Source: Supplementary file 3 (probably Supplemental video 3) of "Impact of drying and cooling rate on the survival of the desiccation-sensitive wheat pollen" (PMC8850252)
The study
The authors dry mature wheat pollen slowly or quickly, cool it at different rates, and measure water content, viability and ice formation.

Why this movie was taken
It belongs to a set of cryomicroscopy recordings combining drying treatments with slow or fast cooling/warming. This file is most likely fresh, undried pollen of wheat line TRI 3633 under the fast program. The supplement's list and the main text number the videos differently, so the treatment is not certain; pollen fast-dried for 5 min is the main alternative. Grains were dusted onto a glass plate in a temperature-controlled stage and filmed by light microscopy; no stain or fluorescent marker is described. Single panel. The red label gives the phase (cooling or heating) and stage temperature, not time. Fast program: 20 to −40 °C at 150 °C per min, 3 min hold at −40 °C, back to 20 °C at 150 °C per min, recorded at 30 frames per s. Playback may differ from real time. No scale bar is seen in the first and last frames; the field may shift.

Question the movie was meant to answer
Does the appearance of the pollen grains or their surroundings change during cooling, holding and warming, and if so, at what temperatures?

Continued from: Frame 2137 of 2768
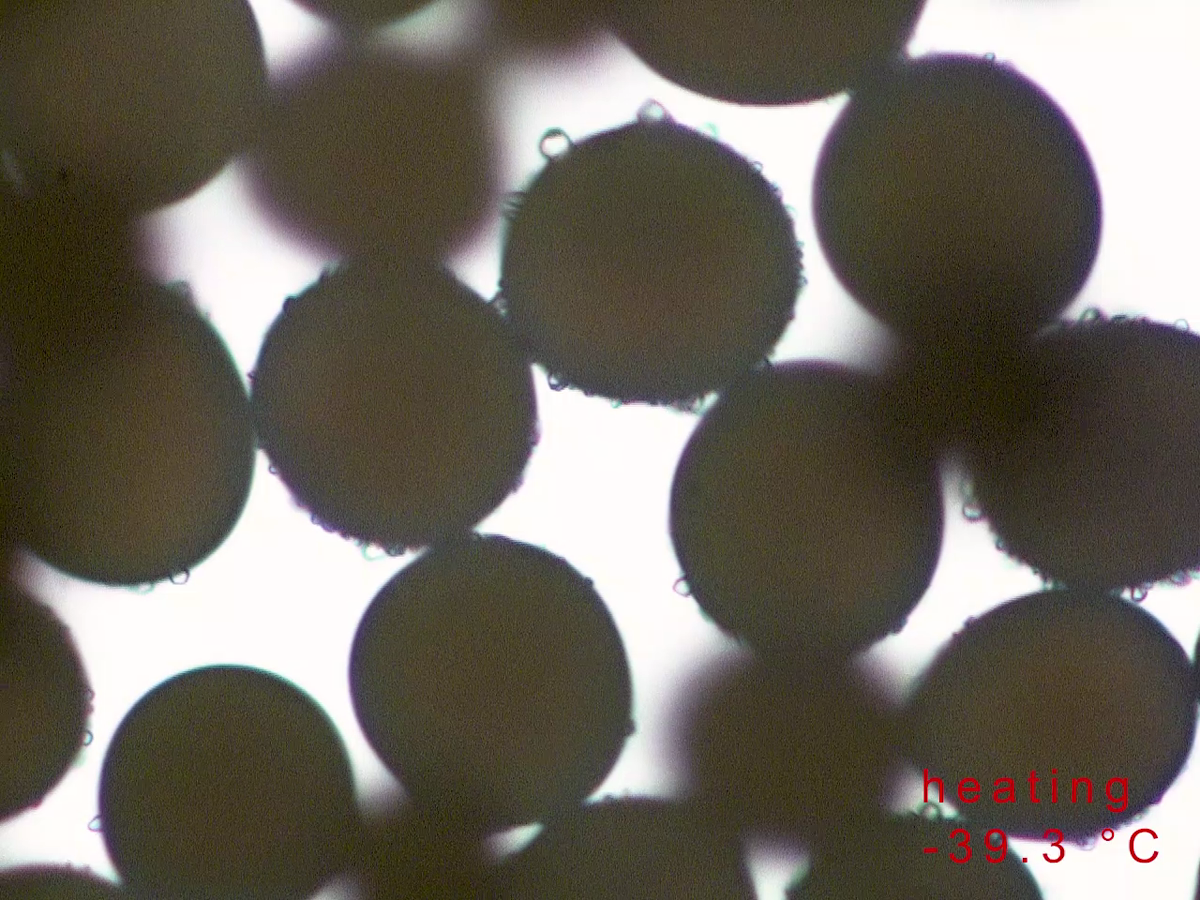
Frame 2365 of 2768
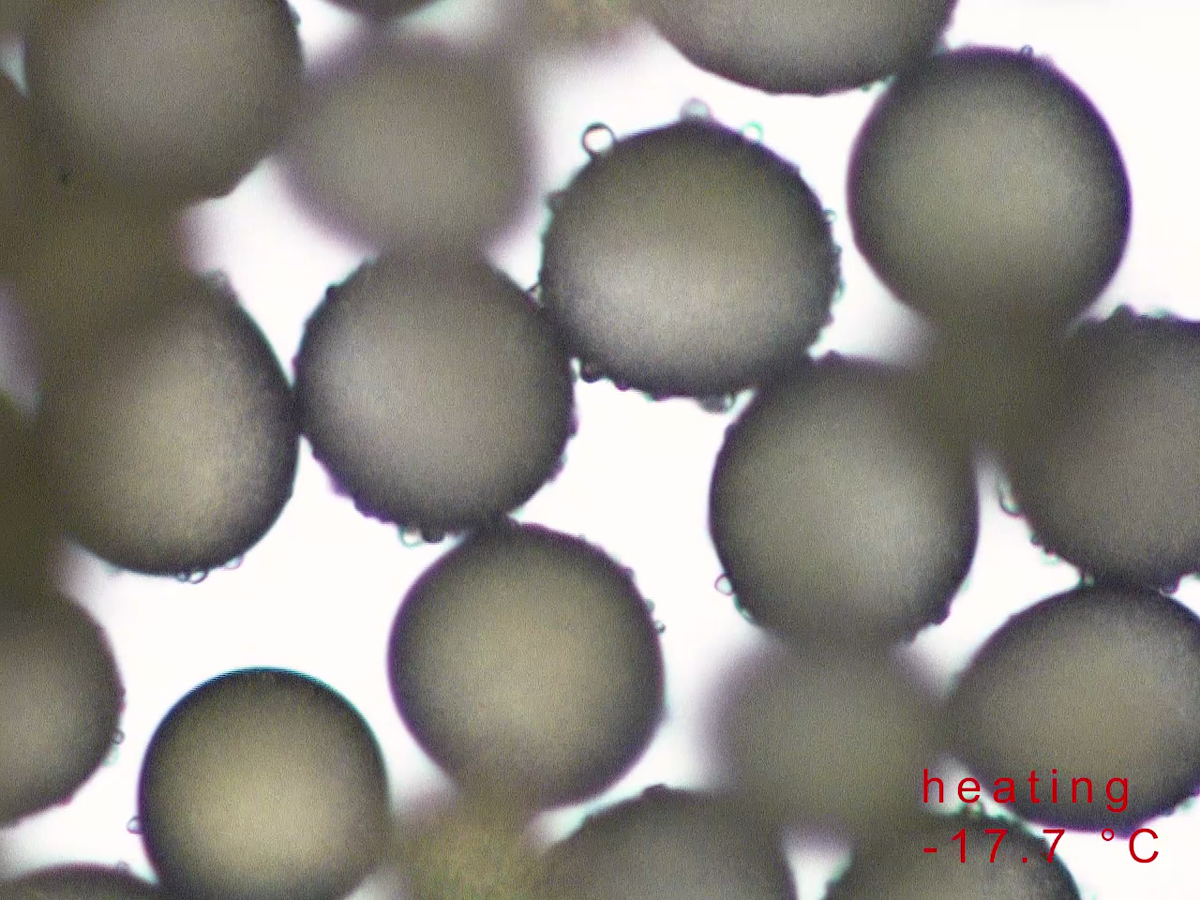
The pollen grains reach their darkest state just after the heating label appears, then begin to lose their internal ice. Every measured grain is darkest near a labelled −38 to −36 °C, starts to clear by about −34 to −31 °C, and clears faster after −25 °C. In a concentrated cytoplasm, ice melts gradually over a range of temperatures as its water returns to the solution, although coarsening into fewer scatterers could also clear a grain.

These labels are implausibly cold for melting. In the companion recording of fresh grains warmed at 1 °C per min, frozen grains are darkest near −22 °C and most clear only above about −15 °C. The simplest reading is that the label here lags the true temperature by roughly 15 °C, or about 6 s at this rate; an unusually depressed melting point is not needed.

The pale, blurred grain clears first, while its round, nearly frost-free neighbour stays dark until about −21 °C and then clears quickly. Such staggering argues against a lighting change alone. Four grains with little frost narrow by about 1.4%, close to the widening that came with freezing, which supports melting. The external frost persists, as nearly pure ice should below 0 °C. No grain leaks, but clearing does not show that membranes survived.

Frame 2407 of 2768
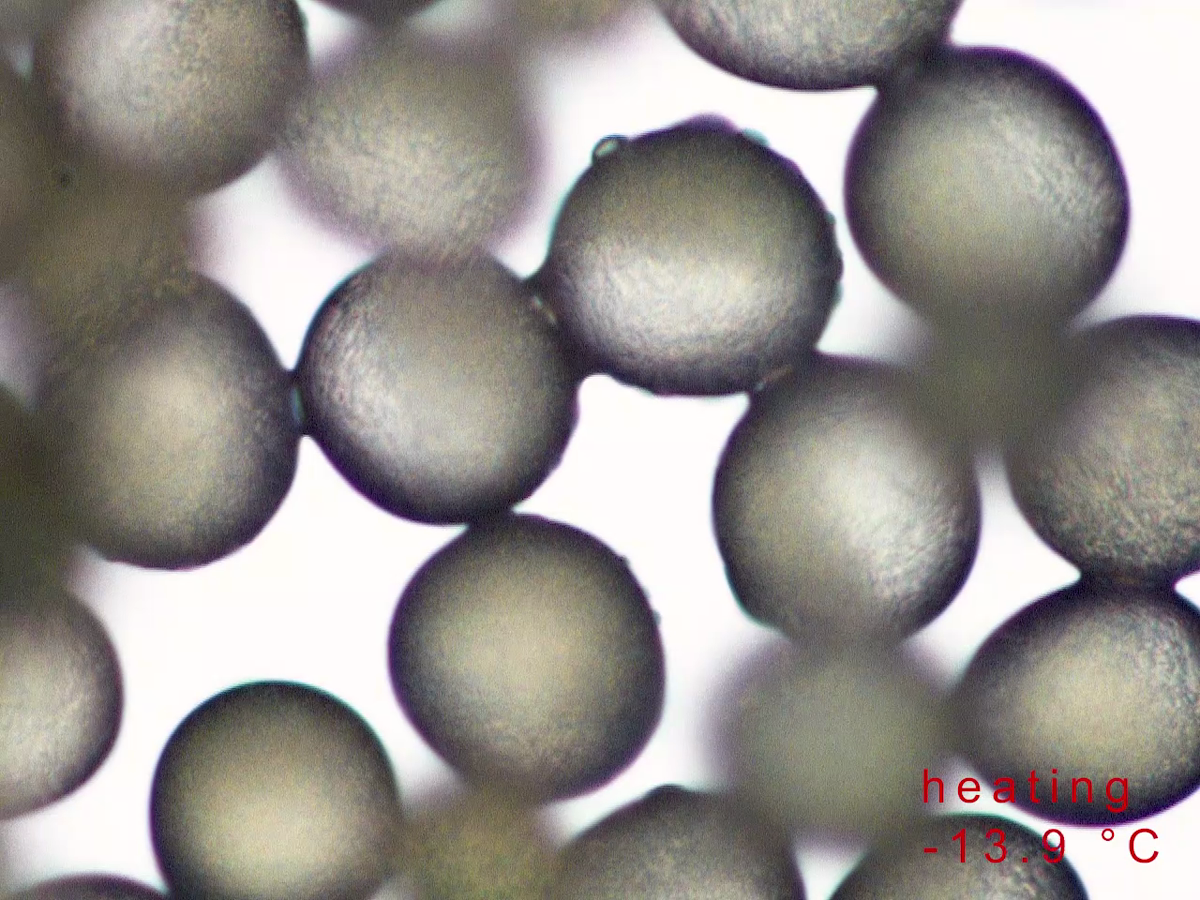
The frost on the pollen grains is melting, and the meltwater spreads over their walls and collects where they touch. In about 1.4 s (at 30 frames per second), most beads flatten and vanish, while smooth concave necks form between neighbours. Those necks indicate liquid held by capillarity, so sublimation alone cannot explain the loss. Some water may also be entering through the walls. The bridges seem to rearrange the group: the pore-bearing grain and its lower neighbour draw their centres about 3% closer, while the pore-bearing grain and the large grain to its other side are pushed or pulled slightly apart. The sparsely frosted round grain forms no obvious neck.

Nearly pure frost should not melt at −17 to −14 °C. Solutes from the grain coat could help, but this fits the lag between label and true temperature already suggested by the early clearing inside the grains. In the companion flash-dried recording, a free ice crystal melts at a label of only about −5 to −3 °C.

The interiors keep clearing and exine relief sharpens, consistent with thaw, though focus may contribute. The pore-bearing grain shows a low dome again but no tube or burst.

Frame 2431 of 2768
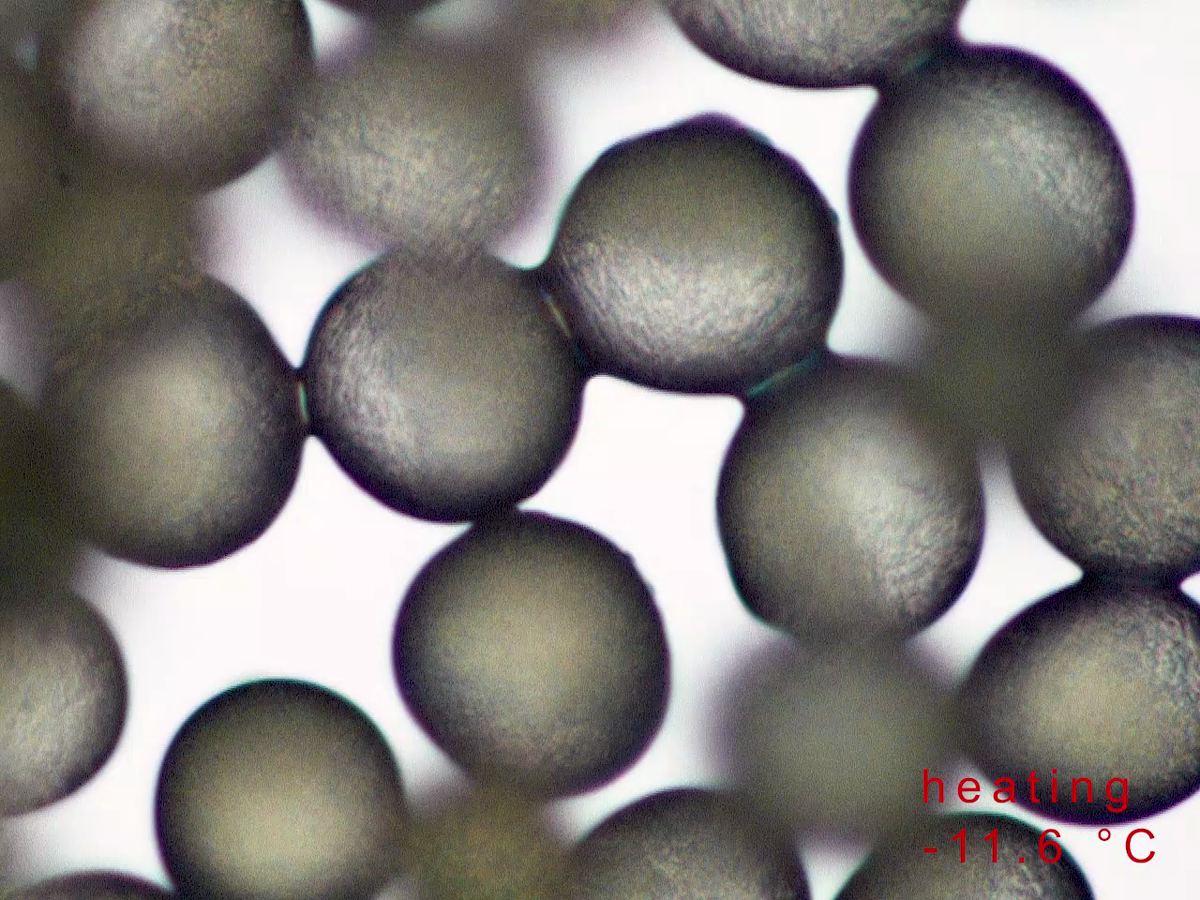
The pollen grains lose almost the last of their external frost, and the meltwater now lies as thin films and bridges between them. The large clear bead on the pore-bearing grain shrinks and merges into the wall film within about 0.4 s (at 30 frames per second), leaving a smoother outline. Over the same interval its contact with the grain below fills into a smooth, clear neck. The other necks hold their shape, so capillary redistribution is nearly complete. Two or three tiny bumps on the flank of the golden-looking grain persist, probably residual ice or wall debris. All grains dim together in steps as the camera adjusts, so this is not refreezing.

If the frost is nearly pure ice, the last melting should mark about 0 °C, so the label may read some 12 °C too cold, roughly a 5 s lag. Internal clearing that began near a labelled −34 °C would then have started nearer −20 °C, much as in fresh grains warmed slowly.

The grains neither shrink nor swell by more than about 1–2%, suggesting little water uptake so far. The pore's low dome is unchanged, and no grain leaks.

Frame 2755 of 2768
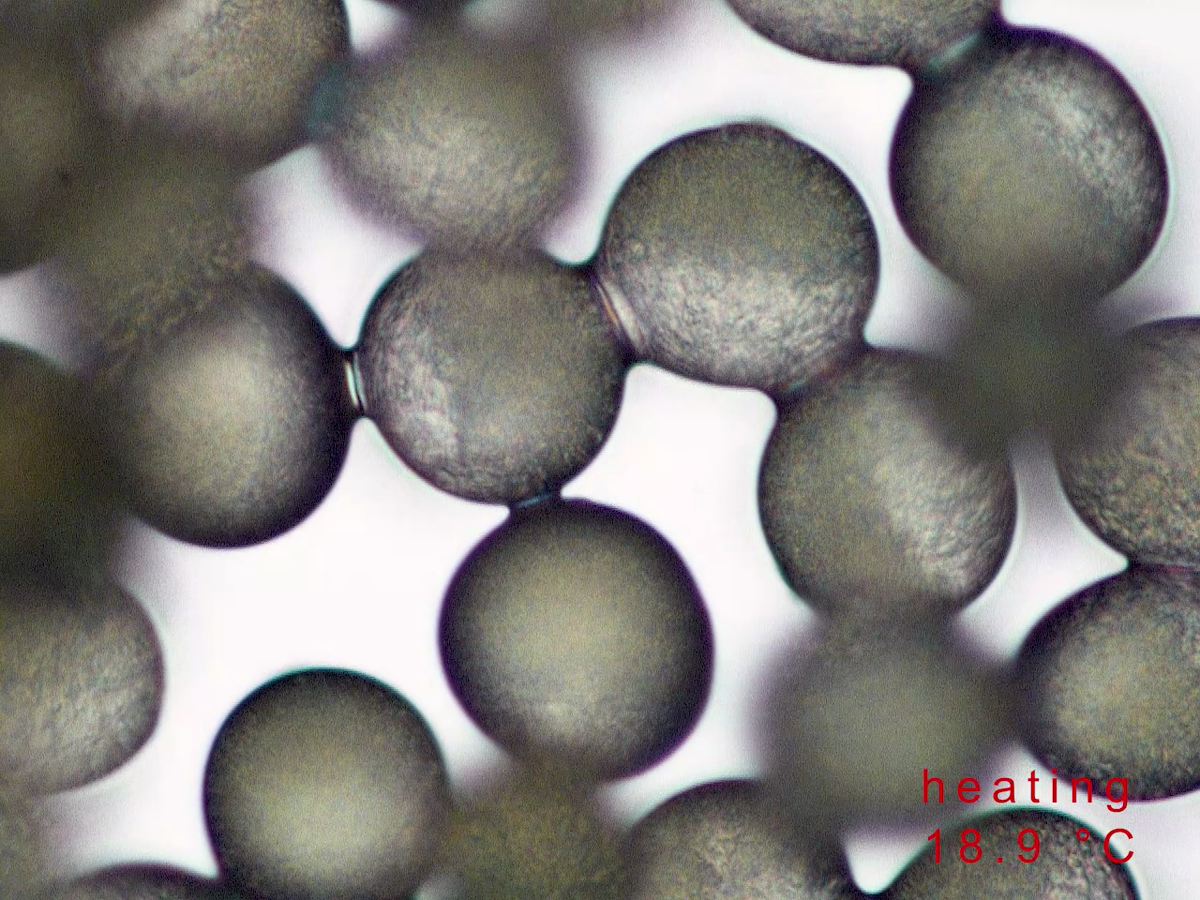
The thawed pollen grains warm to 18.9 °C without bursting or extending a tube, while they slowly lose size and probably water. The golden-looking grain's last bumps vanish by −6.4 °C, so they were probably ice, and the pore's dome nearly flattens, so part of what I called pore relief was probably ice or meltwater.

The pore-bearing grain then narrows by about 4%, its neighbour below by 3%, the large upper grain by 2.5%, the round grain by 2% and the golden-looking grain by just over 1%, mostly at labels above 0 °C. Focus also changes, and the 5% approach of the first two partly undoes their separation during melting, so capillary pull contributes. Yet the shared direction makes real shrinkage likely. In the companion recordings of slow cooling, grains that froze crumple in air after thawing, while grains that stayed unfrozen mostly keep their shape, so rapid water loss is a plausible mark of freezing damage. A clear liquid gap opens where the golden-looking grain meets its upper neighbour.

Bridges this small should evaporate quickly if they were pure water in dry air. Their persistence suggests humid air or dissolved material, perhaps sugars leaking through ice-damaged membranes or coat substances. Only a viability or germination test could show which grains survived.

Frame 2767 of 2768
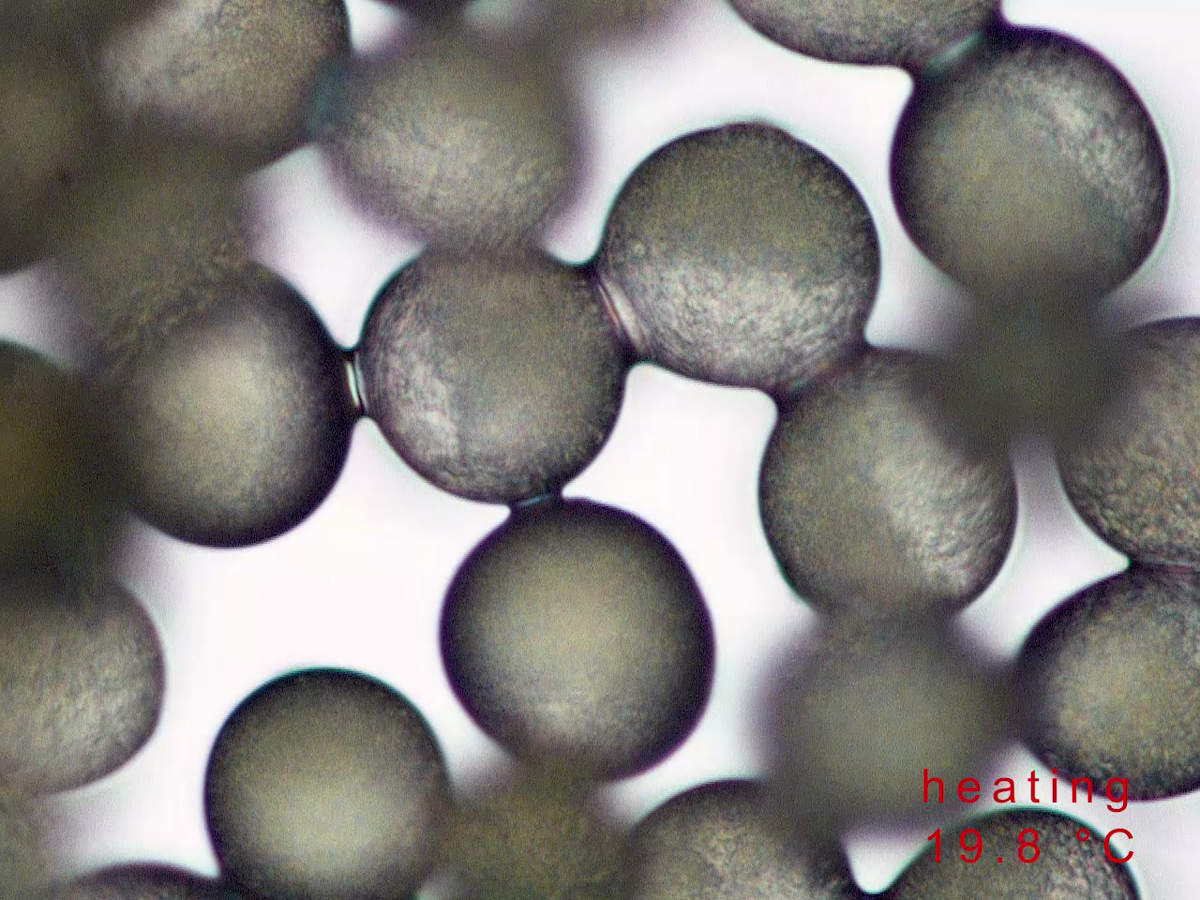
The thawed pollen grains do not visibly change over the last 12 frames (0.4 s at 30 frames per second), as the stage label reaches 19.8 °C. Their diameters and the liquid bridges between them stay constant, and no grain bursts, leaks visibly or extends a tube. The interval is too short to test the slow shrinkage I suspected. Tube growth would not be expected so soon, even from live grains, without a stigma or germination medium.

The movie's answer is that visible change begins not during cooling but in the −40 °C hold, when supercooled cell water probably freezes grain by grain. Frost then collects on the walls. Around the start of warming the frozen interiors darken further, probably as fine ice coarsens, and then clear before the frost melts, at labels that lag the true temperature by perhaps 12 °C or more. This shows that fresh grains hold much freezable water and carry it supercooled through fast cooling. The plump shapes at the end show that the tough walls held, not that the membranes or sperm cells inside survived.

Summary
Mature wheat pollen grains are large, starch-filled cells whose strong walls enclose water that can freeze. The opening title says these are fresh grains filmed in real time. Cooling in air, they stayed visibly unchanged to −40 °C, labelled from about 30 s. Their water probably supercooled, with no surrounding liquid to seed ice. About 18 s into the hold (near frame 1440, 48 s), grains began darkening individually, several within 0.2 s, and widened by about 1.5–2%. Most followed by about 52 s, probably as fine ice crystals filled the cytoplasm. Most of the 3 min hold is then cut. Frost beads grew across it, mostly on early-frozen grains. Just before the heating label the grains darkened again, probably as ice coarsened in early warming, and were darkest near 72 s. Interiors cleared from about 73 s and narrowed by about 1.4%; frost melted into liquid bridges by about 81 s. Grains then narrowed by a further 1–4%. None burst, but intact walls say nothing certain about membranes, sperm cells or viability.

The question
Yes, appearance changes, but mainly during holding and warming. Cooling produced no visible change (frames 181–900). At −40 °C, grains darkened (about 1438–1550) and frost grew on their walls (clear by 1795). Darkening deepened from about 1940–2040 to a minimum near 2150–2170. Interiors then cleared from a labelled −34 to −31 °C, fastest after −25 °C, and frost melted at about −17 to −12 °C (2371–2431). The movie answers clearly whether appearance changes, but only partly at what temperatures. Nearly pure frost should melt near 0 °C, so warming labels probably lag by 12 °C or more. Fresh grains cooled slowly in a companion recording froze mostly near −34 °C, so grains here may also have lagged during cooling. The cut hold hides events, and ice is inferred from darkening, swelling and clearing, without calorimetry.

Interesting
1. Frozen grains darkened a second time around the start of warming. In companion recordings the same happens only during heating, while unfrozen grains stay bright, so coarsening of fine ice is likely and a lighting change unlikely. Faster warming might prevent it. Put a temperature sensor beside the grains, vary the warming rate and compare darkening with germination.

2. Early-frozen grains carried most frost, while late-frozen ones stayed nearly smooth, though at least one early-frozen grain had little. Frozen cells may seed surface ice, which then draws vapour from supercooled neighbours. Two overlapping grains also froze together, yet other grains stayed clear beside frozen ones, so contact seeding is uncertain. Film the whole hold at controlled humidity and high speed, comparing isolated and touching grains.

3. Liquid bridges persisted to 19.8 °C while grains narrowed by about 1–4%. In slow companion recordings, frozen grains crumple after thawing and unfrozen ones mostly do not, which suggests ice-damaged membranes. Leaked water and sugars, meltwater, humid air, coat substances and capillary pull could all feed the bridges. The bridges are certain, leakage is not. Analyse the liquid for sugars and ions, then test membrane integrity and germination against unfrozen controls.

